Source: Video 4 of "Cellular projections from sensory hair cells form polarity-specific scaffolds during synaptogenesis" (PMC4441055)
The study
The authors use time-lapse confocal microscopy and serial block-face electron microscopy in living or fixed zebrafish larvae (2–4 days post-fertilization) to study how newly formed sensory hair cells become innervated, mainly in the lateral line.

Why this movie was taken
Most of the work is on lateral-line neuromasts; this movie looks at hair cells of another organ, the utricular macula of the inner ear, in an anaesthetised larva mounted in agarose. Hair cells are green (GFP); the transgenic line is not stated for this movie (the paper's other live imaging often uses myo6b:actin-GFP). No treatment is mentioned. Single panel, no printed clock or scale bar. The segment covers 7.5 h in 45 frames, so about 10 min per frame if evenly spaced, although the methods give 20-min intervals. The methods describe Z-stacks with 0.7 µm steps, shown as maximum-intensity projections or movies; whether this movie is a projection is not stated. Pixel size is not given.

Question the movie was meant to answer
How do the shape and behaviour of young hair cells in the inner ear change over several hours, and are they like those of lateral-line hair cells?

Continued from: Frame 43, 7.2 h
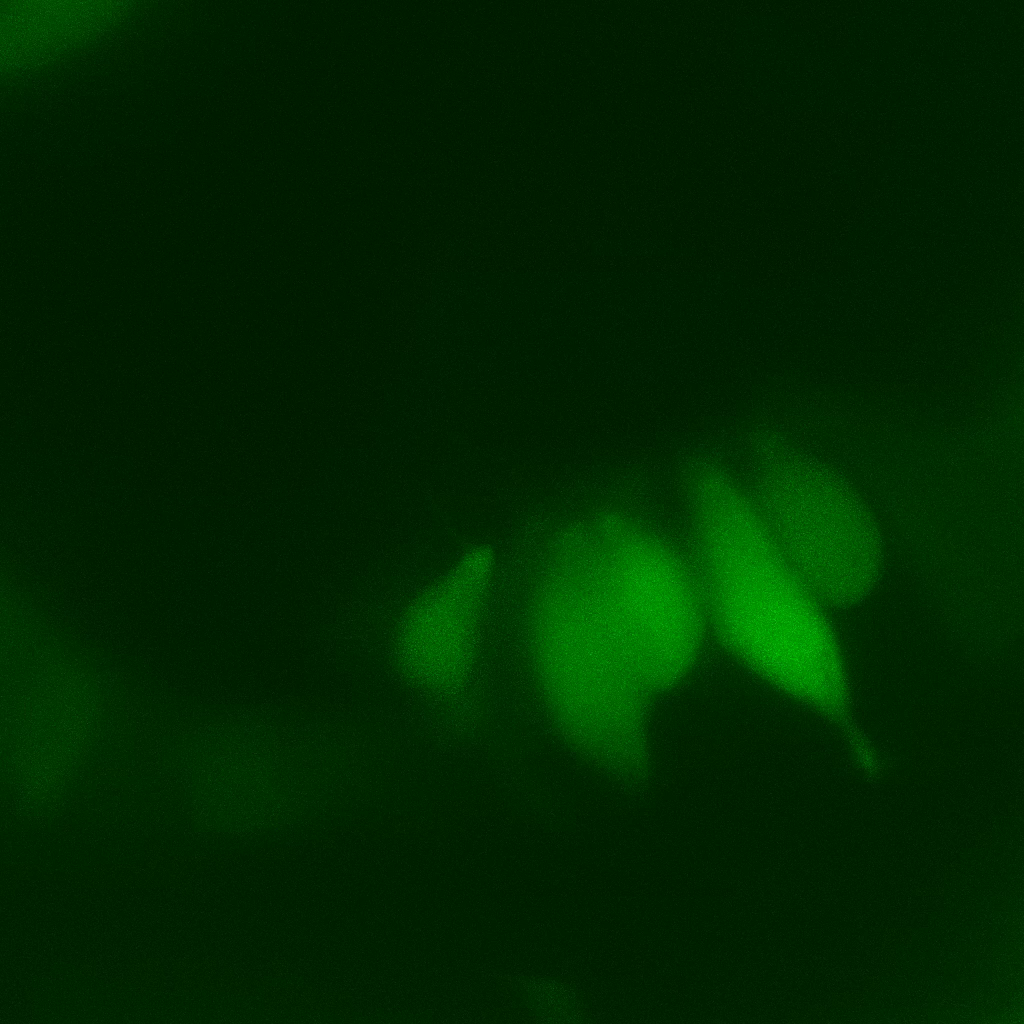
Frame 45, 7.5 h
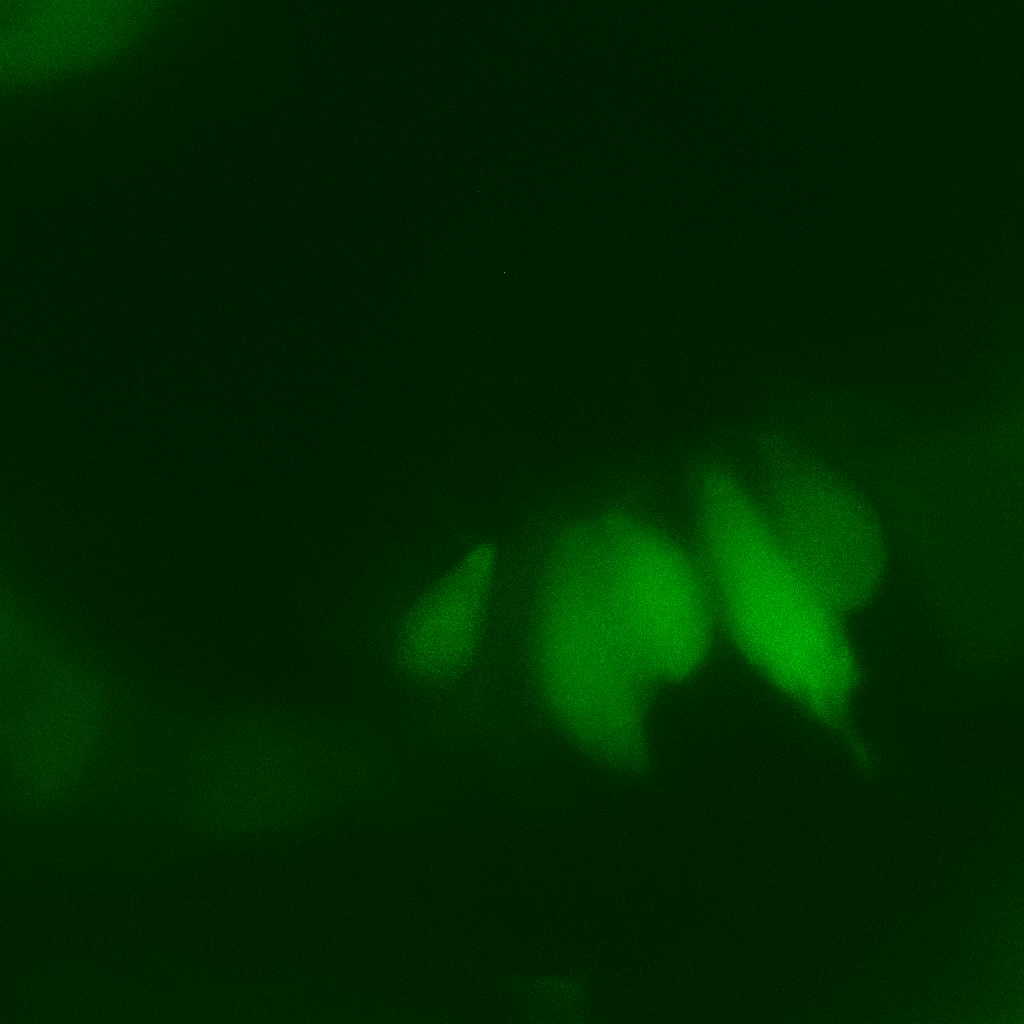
The elongated, probably immature hair cell shifts cytoplasm toward its base again while keeping the thin neck. The neck is still distinct at 7.3 h, then looks finer by 7.5 h and its terminal swelling is no longer clear. Meanwhile the lower body broadens into a blunt shoulder with small irregular points, much like the angular foot near 5.8 h. The tip hardly moves, so this is reshaping rather than outgrowth, probably actin-driven protrusion and contraction, although the tip may be dimming partly through focus.

The process beneath the large bright cell stays a pointed wedge, and the end cell remains smooth and compact.

Over 7.5 h, at least one utricular hair cell repeatedly remodels a basal process without clear net lengthening. This resembles the dynamic basal projections reported in young lateral-line hair cells and could help find afferents, but cell age and nerve contact remain untested here.

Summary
The utricular macula's hair cells carry apical bundles that sense otolith movement and basal ribbon synapses that signal to statoacoustic afferents, so a new cell's base must meet a nerve ending. Most cells that can be followed stay compact and keep their order. One elongated, probably immature cell repeatedly reshapes its base. A faint streak is already present at 0 h and becomes a tapered process with a distal swelling by 1.5–2.0 h, joined by a faint visible neck at 2.2–2.6 h. The base blunts at 3.1 h, re-forms a stout spike by 4.1 h and swells into a club at 5.1 h. It becomes an angular foot near 5.8 h, a spindle with a tail at 6.1 h, and a broad body with a thin neck at 7.0–7.5 h. The process changes calibre and direction without clear net lengthening. A second process beneath the large bright cell is a faint strand from about 3.2–3.4 h and clear by 4.1 h, then widens, sharpens and rounds in turn before ending as a pointed wedge. Actin-driven protrusion and contraction is the likely mechanism, but actin is not shown. The macula drifts and the optical section moves through it: the outermost cells seen at the start almost vanish while deeper or hidden ones become clear. Tracking of individual cells and small shape changes are therefore less certain.

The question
The movie answers partly. At least one utricular hair cell extends a basal process well beyond its neighbours' bases and remodels it within tens of minutes. The frames at 2.4, 3.1, 4.1, 5.1, 5.8–6.1 and 7.0–7.5 h show this best, and the late ones are hardest to explain by focus. A second process, clear at 4.1 h, suggests that the behaviour is not unique to one cell, while the neighbour nearest the elongated cell stays smooth. In the study's lateral-line movies, young cells likewise form processes with narrow necks and broad or fine-pointed ends that change over tens of minutes. In neuromasts such basal projections belong to about 5–15 h after a hair cell's birth (PMC5997450). The authors call the utricular cells nascent, but this movie contains no age marker or labelled afferent, so youth, quantitative similarity and a role in innervation remain unproven here.

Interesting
1. The elongated cell seems to shift volume between body and process while its apex-to-tip length varies by only about 10% from 5.1 to 7.5 h, and its tip swings sideways between 6.1 and 7.2 h. The cell may be searching locally rather than growing outward. I am moderately confident of the reshaping, less of constant length, because depth is not controlled. Membrane and F-actin reporters in faster 3D imaging, with actin or myosin inhibitors, would test this.

2. At 4.1 h both processes point obliquely the same way. They could share a cue from afferents, or simply follow the cells' tilt. Another of the study's movies shows lateral-line hair cells extending large projections in a neuromast that lacks lateral-line neurons, so a nerve is not needed to start them there, though it could still bias their direction. My confidence is low with two processes. Labelled statoacoustic neurons, and larvae lacking them, would separate these explanations in the ear.

3. The elongated cell, barely visible at 0 h, is among the brightest by 7.5 h, while other cells fade. It may be accumulating GFP as it differentiates, which would support youth. However, the dim cell at the opposite end brightens until about 5 h and then fades again, as expected of a focal plane passing through it, so focus is at least as likely. Full Z-stacks normalised to a ubiquitous second reporter, with birth-dating and a ribbon marker, would test this.

